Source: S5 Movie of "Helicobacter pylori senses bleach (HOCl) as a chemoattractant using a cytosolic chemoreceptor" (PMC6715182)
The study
The authors test whether and how H. pylori senses hypochlorous acid (HOCl, bleach), an oxidant made by neutrophils during inflammation. They combine assays of purified chemotaxis proteins with films of swimming bacteria, including strains lacking chemoreceptors or signalling proteins.

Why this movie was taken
It is a control in the swimming-reversal assays. The bacteria are a cheA mutant of strain G27, lacking the kinase CheA, which relays chemoreceptor signals towards the flagella; it serves as a chemotaxis-null strain. Motile cells were mixed with HOCl in PBS buffer (pH 7), 1 mM HOCl as captioned, and imaged immediately under a coverslip at 37°C. S4 Movie shows the same mutant in buffer alone. Single panel, brightfield, 20× objective, no fluorescent marker; greys and rings are optical contrast. The methods give 30 s recordings at 25 frames per second; no clock is printed, and the playback speed of this file is unsure. Scale bar 100 µm (printed as "100 uM").

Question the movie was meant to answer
How do cheA mutant bacteria swim in 1 mM HOCl, and does their rate of swimming reversals differ from that in buffer?

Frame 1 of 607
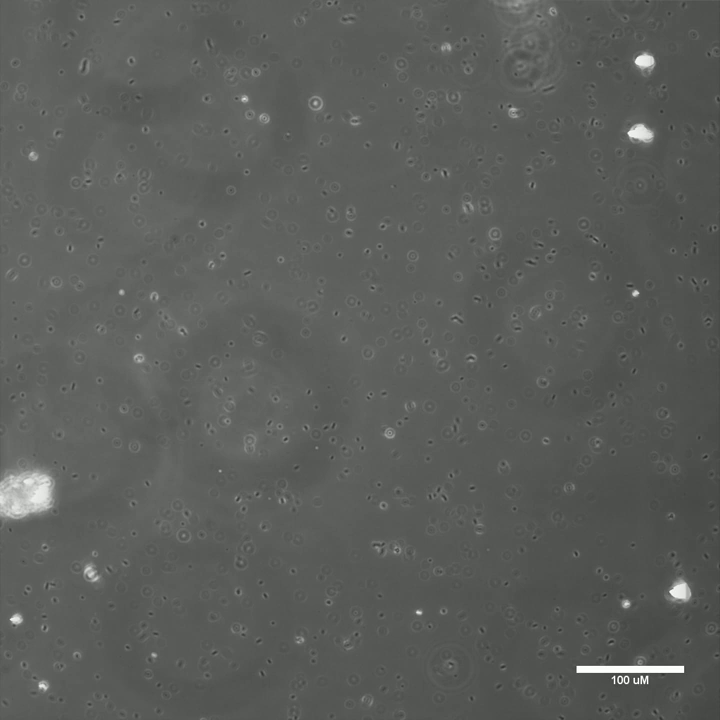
These *Helicobacter pylori* are short, helical rods driven by a tuft of sheathed flagella at one pole. From other work, the rotary motors normally push the cell forward and, when they switch direction, pull it backward, producing a reversal. Chemoreceptors set how often this happens by controlling the kinase CheA, which passes phosphate to CheY; phospho-CheY then binds the motor and promotes switching. Without CheA, these cells should still build and power flagella but lack that route, so they are expected to swim in long, smooth runs with few reversals. The film asks whether 1 mM HOCl alters their swimming without CheA. A change would point to a direct effect on motors, energy supply or cell integrity; no change in reversals relative to buffer would suggest that any HOCl response in intact strains needs CheA.

At the start, hundreds of cells are mostly dispersed as individuals through the fluid: sharp dark rods lie near the focal plane, while ringed ones sit above or below it. Rods point in many directions, with no obvious common alignment or mass clumping. A few paired or bent forms may be dividing or touching cells. Intact outlines do not prove viability, and one frame cannot show who is swimming or reversing.

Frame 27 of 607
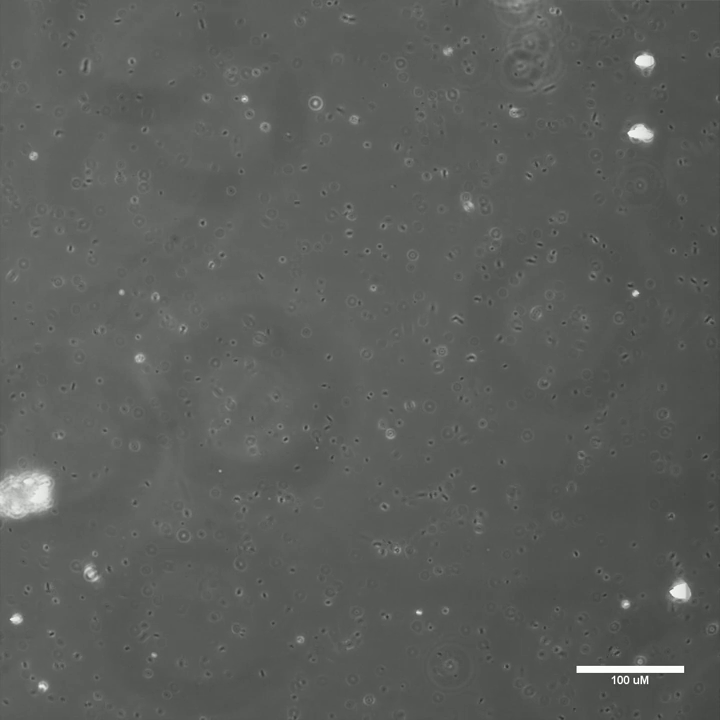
Dozens of *cheA* cells are swimming in 1 mM HOCl, so the oxidant has not abolished flagellar rotation or the ion gradient that powers it. Across the field about fifty cells travel at once, on straight runs, wide arcs and tight loops, most of them faint or slightly out of focus. Above and right of centre, one rod follows about three-quarters of a clockwise circle roughly 18 µm wide. If the film runs at 25 frames per second, that is about 43 µm per second, too fast and too directed for diffusion. This is a turn, not a reversal: the cell comes round gradually rather than backing along its track. In other flagellated bacteria, such arcs arise when a rotating cell swims close to a surface, probably the case here.

Most neighbours still barely shift, including a bent pair of cells joined end to end near the centre. They may be stuck to the glass, non-motile or damaged; without the buffer film, HOCl cannot be blamed. Continued swimming without an obvious reversal fits loss of CheA, but one second is too short to give a rate.

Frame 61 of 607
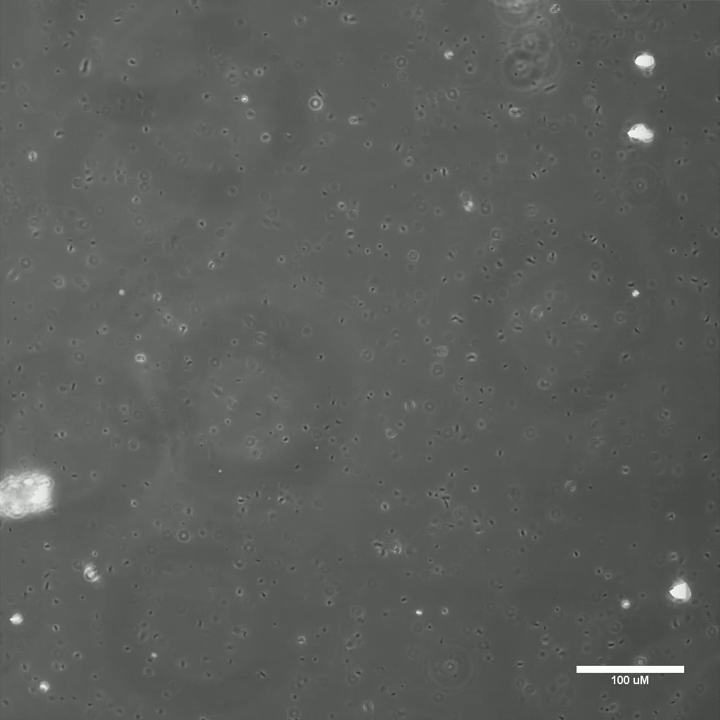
Flagellar motors remain energised in dozens of *cheA* cells after further HOCl exposure. The rod circling above and right of centre completes a full clockwise lap of its loop, about 18 to 19 µm wide, in 34 frames, or 45 µm per second at 25 frames per second, the same as before. Its heading advances steadily at every step, supporting continuous rotation in one direction near a surface: drag on the rotating body and flagella would bend the run, with no need for a motor switch.

One cell does something different. Left of and below the centre, a rod creeps along its own axis at about 7 µm per second, pauses, then swims off the opposite way along the same axis at about 30 µm per second. This looks like a reversal, although a cell dragging on the glass and then breaking free could look similar.

Many other cells, including the bent pair, hold their places, and a few change from ringed to dark with little sideways movement, probably by shifting in depth or tilting. There is no sign yet of a population-wide loss of motility.

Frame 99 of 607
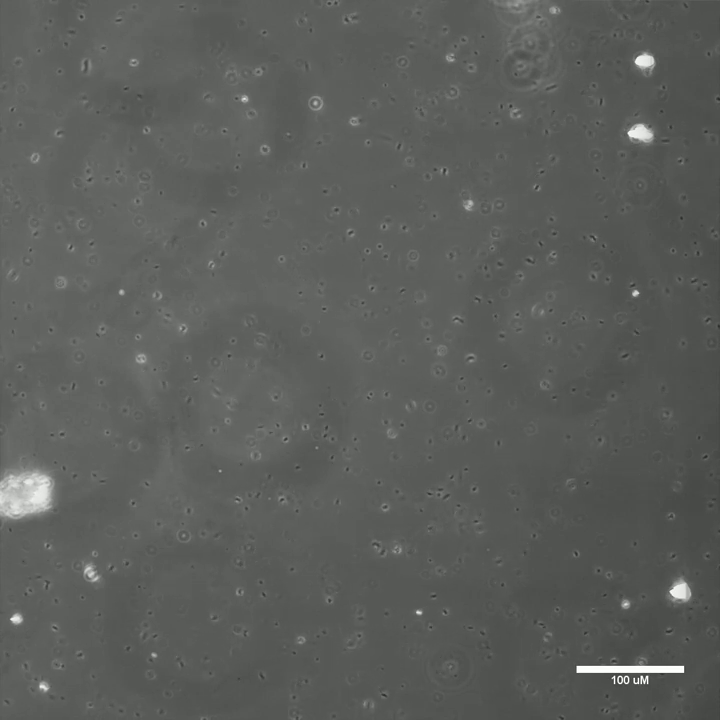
The *cheA* circler above and right of centre keeps its flagella turning in the same sense in HOCl, with no sign of a motor switch. It makes about one and a quarter clockwise laps of a loop 17 to 18 µm wide in 38 frames, about 45 µm per second at 25 frames per second, as it has since the film began. A reversal should have sent it back along its path. In *H. pylori* it should also change the curve, because from other work pushing and pulling cells circle in opposite senses near glass (PMC7834020); neither is seen. Many other swimmers cross the field, and the tight loops among them also run clockwise.

A ringed, out-of-focus cell just below the circler moves steadily to the left, about 25 µm over this interval. At roughly 17 µm per second this is swimming, not sinking or diffusion. Many neighbours, including the bent pair, stay put, so it is not bulk flow either. Motility remains mixed, and one circling cell cannot establish a reversal rate.

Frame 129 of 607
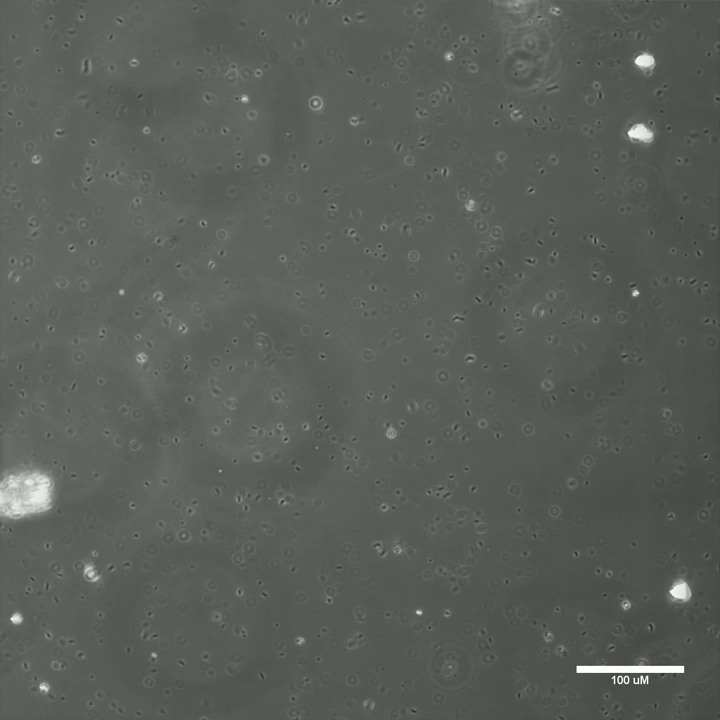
The circler's motors keep turning in the same sense despite HOCl. Above and right of centre it completes a little more than one clockwise lap on a loop about 17 µm wide, at nearly 50 µm per second at 25 frames per second, so its speed has not fallen. Its heading advances steadily through every part of the loop without backing up. That extends its run to about five seconds with no visible motor switch, which is what loss of the CheA-to-CheY signal should produce, although one cell cannot give the rate.

Its behaviour is shared. About fifty other cells are swimming across the field, several on tight clockwise loops of their own, so sustained one-way rotation near glass is a common state of this mutant here rather than one cell's quirk. Most of the remaining cells, including the bent pair, stay in place. The rings that appear around cells everywhere in the last frame come from a video refresh and report no swelling, lysis or collective movement.

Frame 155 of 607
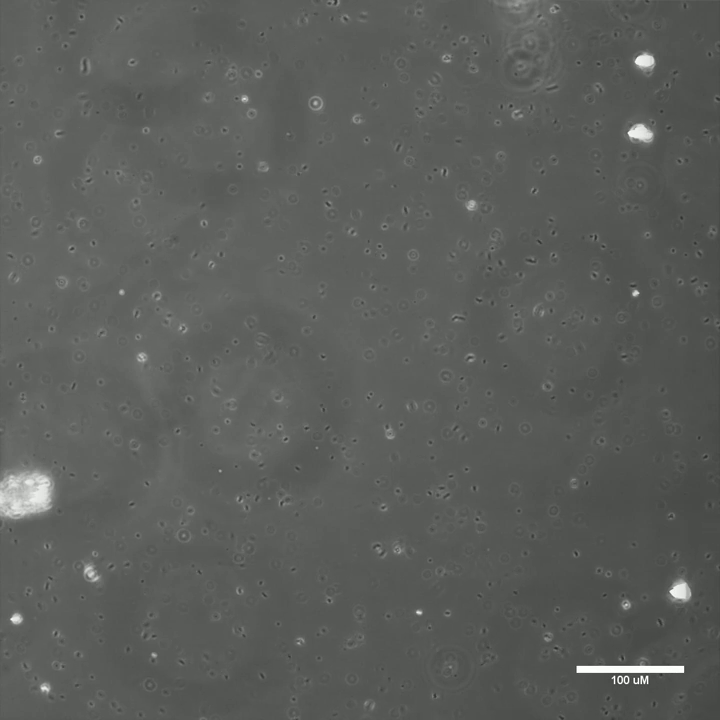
The clockwise circler keeps its flagellar motors turning in one sense, and its energy supply shows no sign of weakening. Above and right of centre it makes another full lap in 26 frames, passing the left, upper and right sides of its loop in order and returning close to its starting point without retracing its path. The loop is still about 15 µm wide, giving roughly 45 µm per second at 25 frames per second, so the ion gradient driving its motors is probably intact. HOCl reacts quickly with proteins and some may already have been consumed, so the dose this cell now experiences is uncertain.

Its continuous run now exceeds three seconds with no visible reversal, as expected without CheA-dependent switching. The loop's direction alone cannot show whether the flagella push or pull, because the film does not reveal which glass surface is nearby. The bent pair and many neighbours remain in place with small tilts, probably Brownian wobble or weak, tethered movement.

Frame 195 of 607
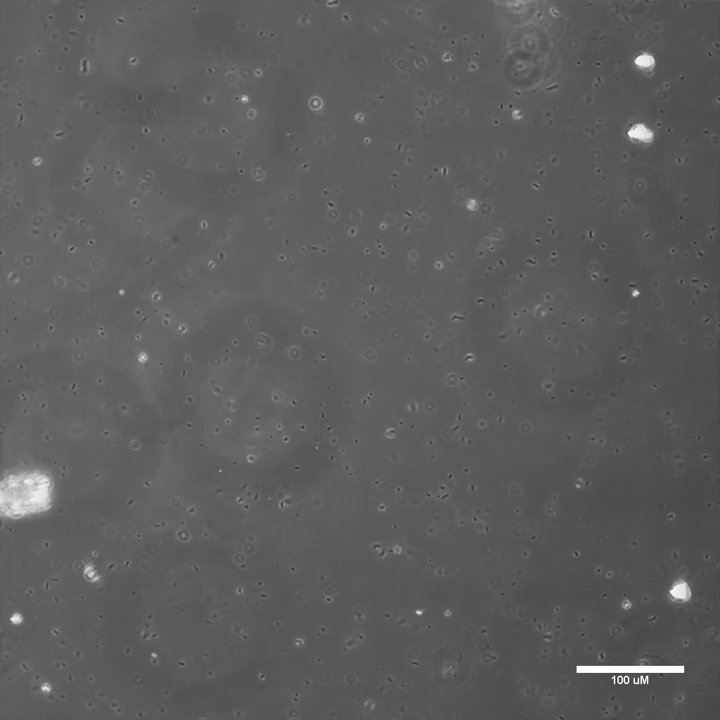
The circler's motors still turn in one sense and have not slowed. Above and right of centre it makes nearly two clockwise laps in 40 frames, about 45 µm per second at 25 frames per second, while its loop tightens from about 17 to about 13 µm. A tighter loop at unchanged speed probably means that the cell swims closer to the glass or at a steeper tilt, rather than with weaker motors.

To its left, a second rod settles into a clockwise loop about 15 µm wide and completes most of a lap through the left, top, right and bottom. It swims at only about 25 µm per second, so circling cells differ in speed from the start rather than fading together. Below and between the two loops, a ringed, out-of-focus cell moves steadily about 20 µm in 33 frames, too far for diffusion, and shows no reversal. Neighbours, including the bent pair, stay in place, so flow is not carrying it. Motility persists in dozens of cells, as expected without CheA.

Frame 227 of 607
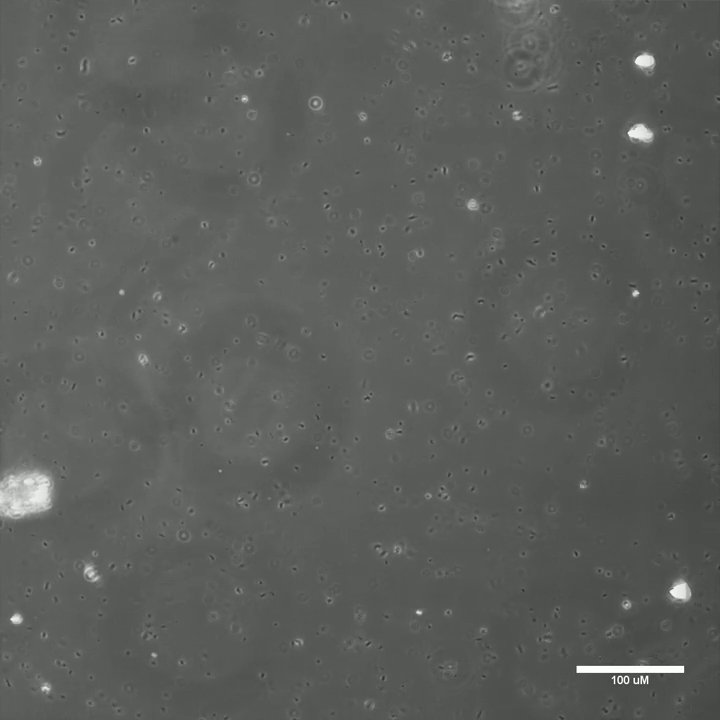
The circler's motors keep enough energy for fast swimming: it makes one clockwise lap in 32 frames on a loop about 15 µm wide, nearly 40 µm per second at 25 frames per second, with no backtracking. The slower circler to its left completes about two-thirds of a lap at about 25 µm per second, also clockwise.

Near the left edge of the field, beside another tight circler, a rod that had been swimming upward stops and then backs down and away, about 19 µm in one second. It looks like a reversal after a near-collision. CheA-dependent signalling cannot have caused it, so either the motors switched spontaneously, or the cell was deflected or turned in depth.

Nearer the centre, the ringed cell barely moves at first, then bends into a steady path about 20 µm long, ending beside a stationary ringed neighbour. Its slow start could be a turn, some movement in depth or a reversal; its incoming path is too unclear to count it. Other neighbours, including the bent pair, stay put.

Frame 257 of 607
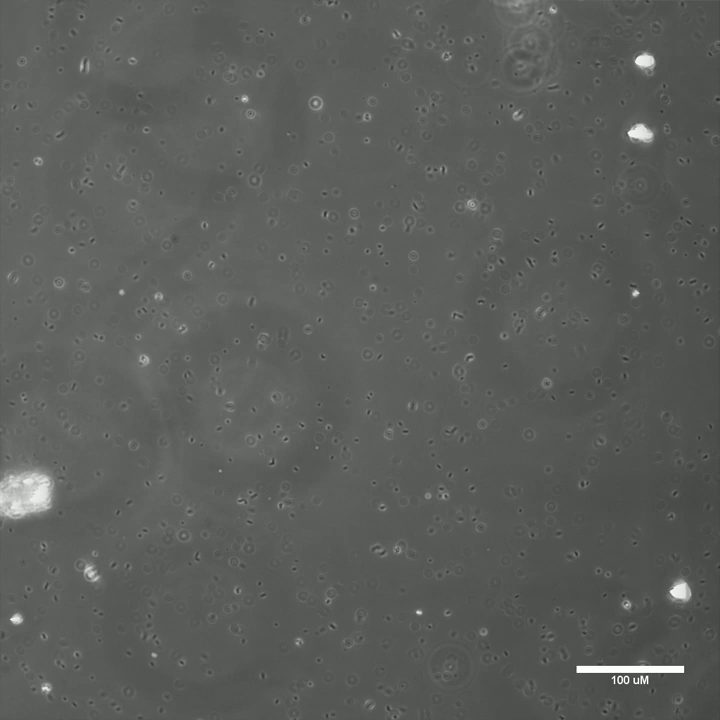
The *cheA* flagellar motors still drive sustained swimming in HOCl. Two clockwise circlers run side by side: the one above and right of centre makes about one lap in 30 frames at about 35 µm per second at 25 frames per second, while the slower one to its left goes from the bottom of its loop through the left and top to the right, about three-quarters of a lap at 25 to 30 µm per second. Neither backs up. The first has now circled for about ten seconds. Their different speeds probably reflect different cells and heights above the glass, because both hold their pace.

The ringed swimmer from the last interval separates from its stationary neighbour and travels about 25 µm upward toward the slower circler's loop, so the two cells had not stuck together. Its departure is steady, but whether the encounter involved a turn or a reversal remains unresolved.

Most neighbours, including the bent pair, stay in place, so motility remains mixed. The rings in the last frame are another video refresh.

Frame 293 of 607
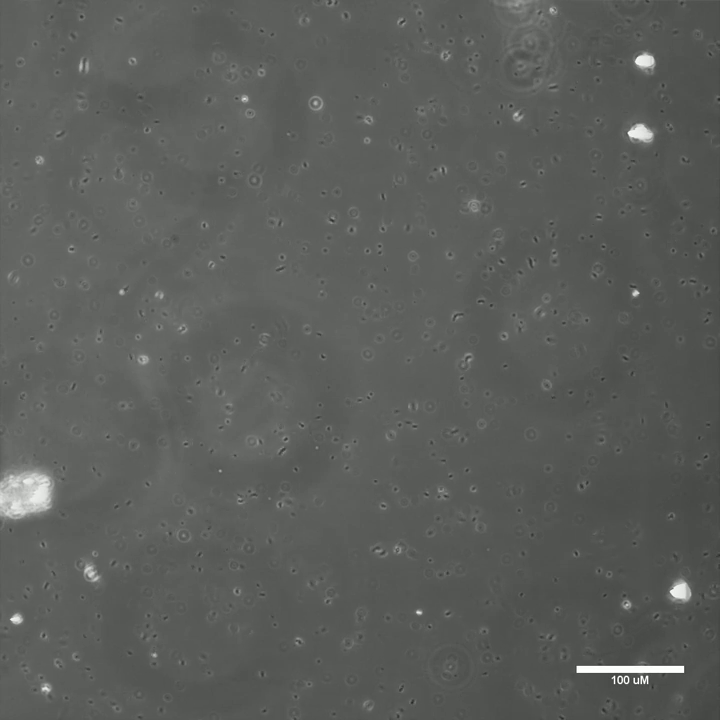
A *cheA* cell leaves its loop without switching its motors. The slower circler, left of the main one, comes down the right of its loop, bends round to the left and then climbs away along a smooth clockwise arc of roughly 50 µm, with no backtracking, at about 35 µm per second at 25 frames per second. Drifting farther from the glass would weaken the drag that bends its path, so circling and straighter running probably are the same rotation at different heights.

The main circler makes one and three-quarter clockwise laps in 36 frames at about 40 µm per second, on a loop now 13 to 15 µm wide. Both curve in the same direction, as expected if their motors turn in the same sense near the same glass surface.

Further left, a third, long rod also swims steadily. Most neighbours, including the bent pair, stay put. These swimmers show no clear switch, consistent with loss of the CheA signal.

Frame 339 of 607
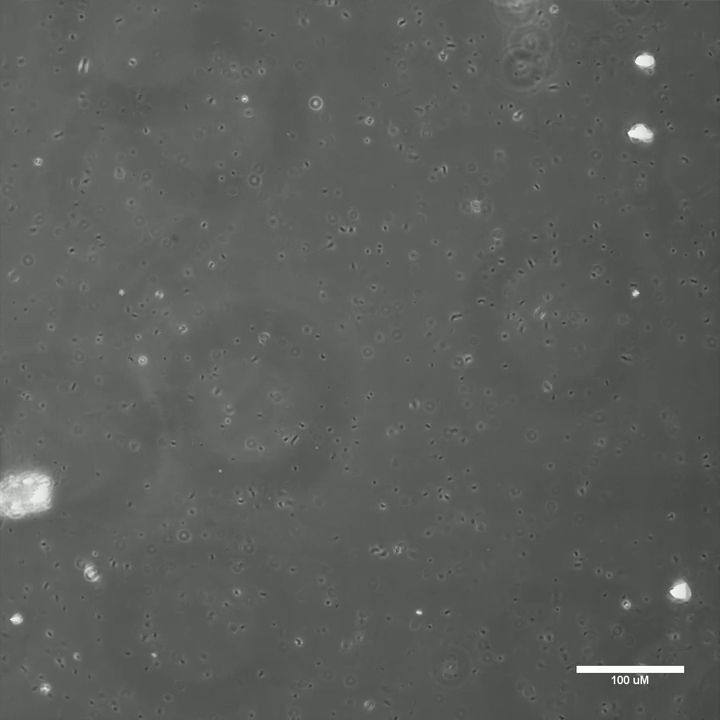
At least one *cheA* motor set drives a nearly straight run in HOCl, so the swimming subset is not limited to tight circles. Left of centre, a long rod moves up and to the right, roughly along its own axis, covering about 50 µm in 46 frames without backtracking, a little under 30 µm per second at 25 frames per second. It may swim farther from the glass than the circler; its length suggests a cell near division.

The circler turns a little over two clockwise laps at about 40 µm per second, on a loop shrunk to roughly 10 to 12 µm.

Near the lower edge, right of centre, another cell that had swum down against a ringed neighbour stops, then backs out along nearly the same line for about 16 µm in one second. This is an apparent reversal. CheA cannot have signalled it, so a spontaneous motor switch or a deflection at contact is more likely than a chemotactic response. Most cells, including the bent pair, stay near their places, arguing against bulk flow.

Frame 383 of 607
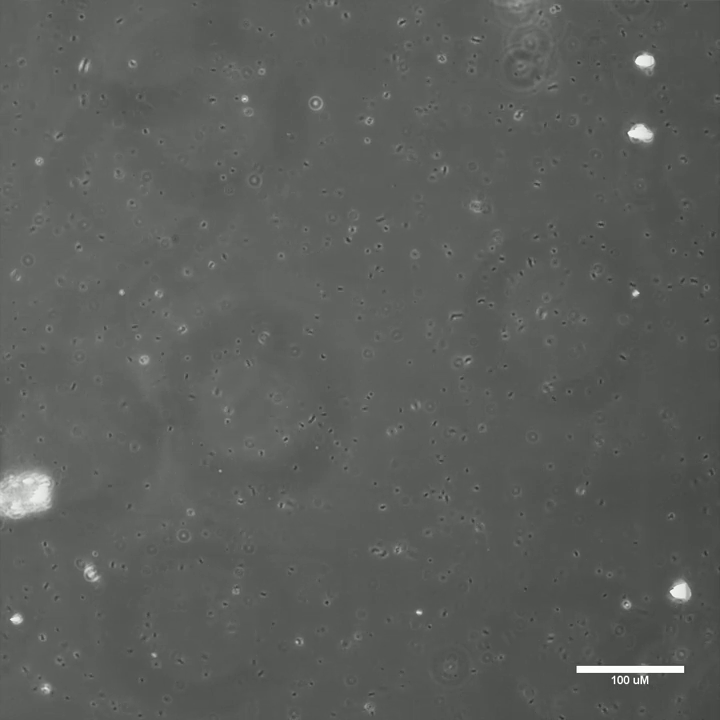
The *cheA* flagellar motors sustain a long run in HOCl: the same long rod left of centre continues up and to the right, pushes past a pair of short cells and emerges beyond them. It covers just over 50 µm in 44 frames, about 30 µm per second at 25 frames per second. With the previous interval, that makes over 100 µm in about 3.6 seconds without visible backtracking. Its unchanged pace suggests its ion gradient is still intact. The bodies nearly overlap as it passes, so a brief motor switch there could be hidden.

One of the pair swings from beside its partner to below it during the passage. It was probably nudged by contact or the swimmer's flow, showing that small displacements need not mean self-propulsion.

The circler makes nearly three clockwise laps at about 40 µm per second on a loop only 8 to 9 µm wide, never turning back. Many neighbours, including the bent pair, stay put. No clear reversal appears, consistent with missing CheA signalling.

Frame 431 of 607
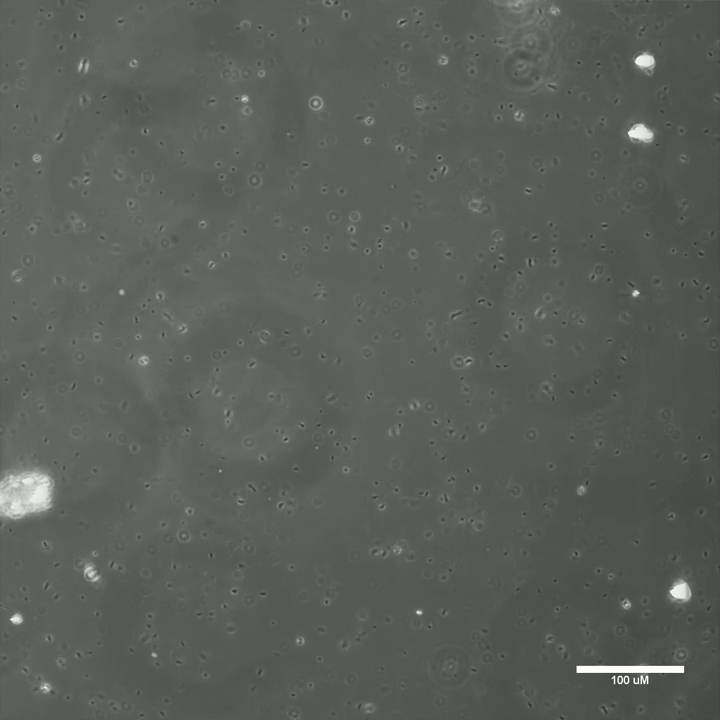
Flagellar rotation continues in dozens of *cheA* cells after about 17 seconds of recording, if the film runs at 25 frames per second. The circler makes about two and a half clockwise laps of its small loop without turning back, at just under 40 µm per second. The long rod left of centre keeps its pace, about 30 µm per second, until it blurs and fades shortly after emerging from the pair, so it has probably climbed out of focus rather than lost thrust.

The clearest event is an apparent reversal. Beside the arched cell below the bent pair, a rod that has just swum down and to the left stops, then backs up and to the right along nearly the same line, about 28 µm in one second. Its body looks shortened at the turning point, so a tight turn in depth cannot be excluded. If it is a reversal, it happened without CheA and is rare among so many smooth swimmers.

Left of centre, another rod moves about 15 µm to the left and settles beside ringed neighbours. Most cells stay put.

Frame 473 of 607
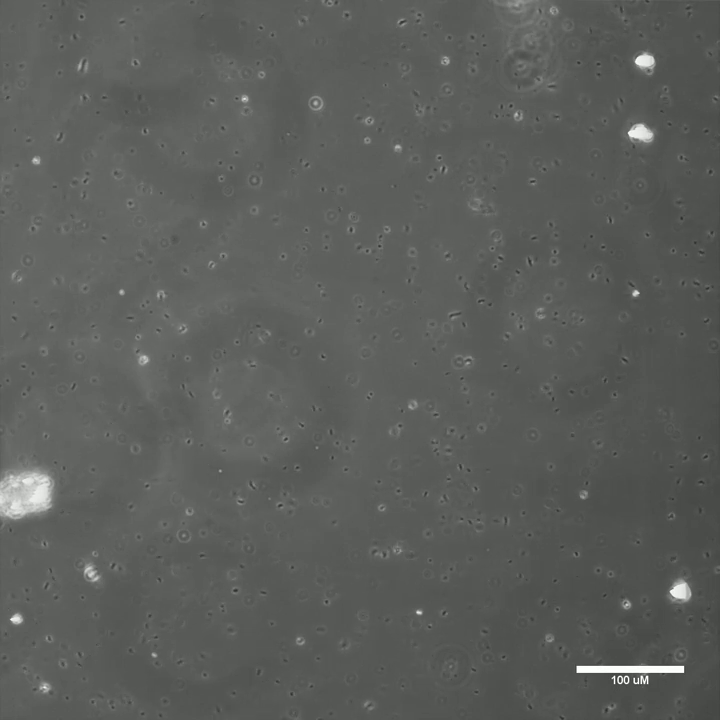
The *cheA* population is still swimming vigorously about 19 seconds into the recording, if the film runs at 25 frames per second. About fifty cells are travelling across the field at once, no fewer than at the start, so HOCl has caused no general loss of motor power, lysis or clumping.

The circler above and right of centre makes about two and a half clockwise laps in 42 frames at about 40 µm per second, on a loop 10 to 11 µm wide. Just right of the bent pair, a rod crosses to the right for about 60 µm in a nearly straight run at over 40 µm per second. Left of centre, a third cell follows a clockwise circle over 15 µm wide at nearly 30 µm per second. Straight runs, wide arcs and tight loops therefore coexist, probably reflecting height above the glass more than motor state.

Stationary cells, including the bent pair, keep their places among these swimmers, which argues against bulk flow. None of these runs shows a reversal, as expected without CheA signalling.

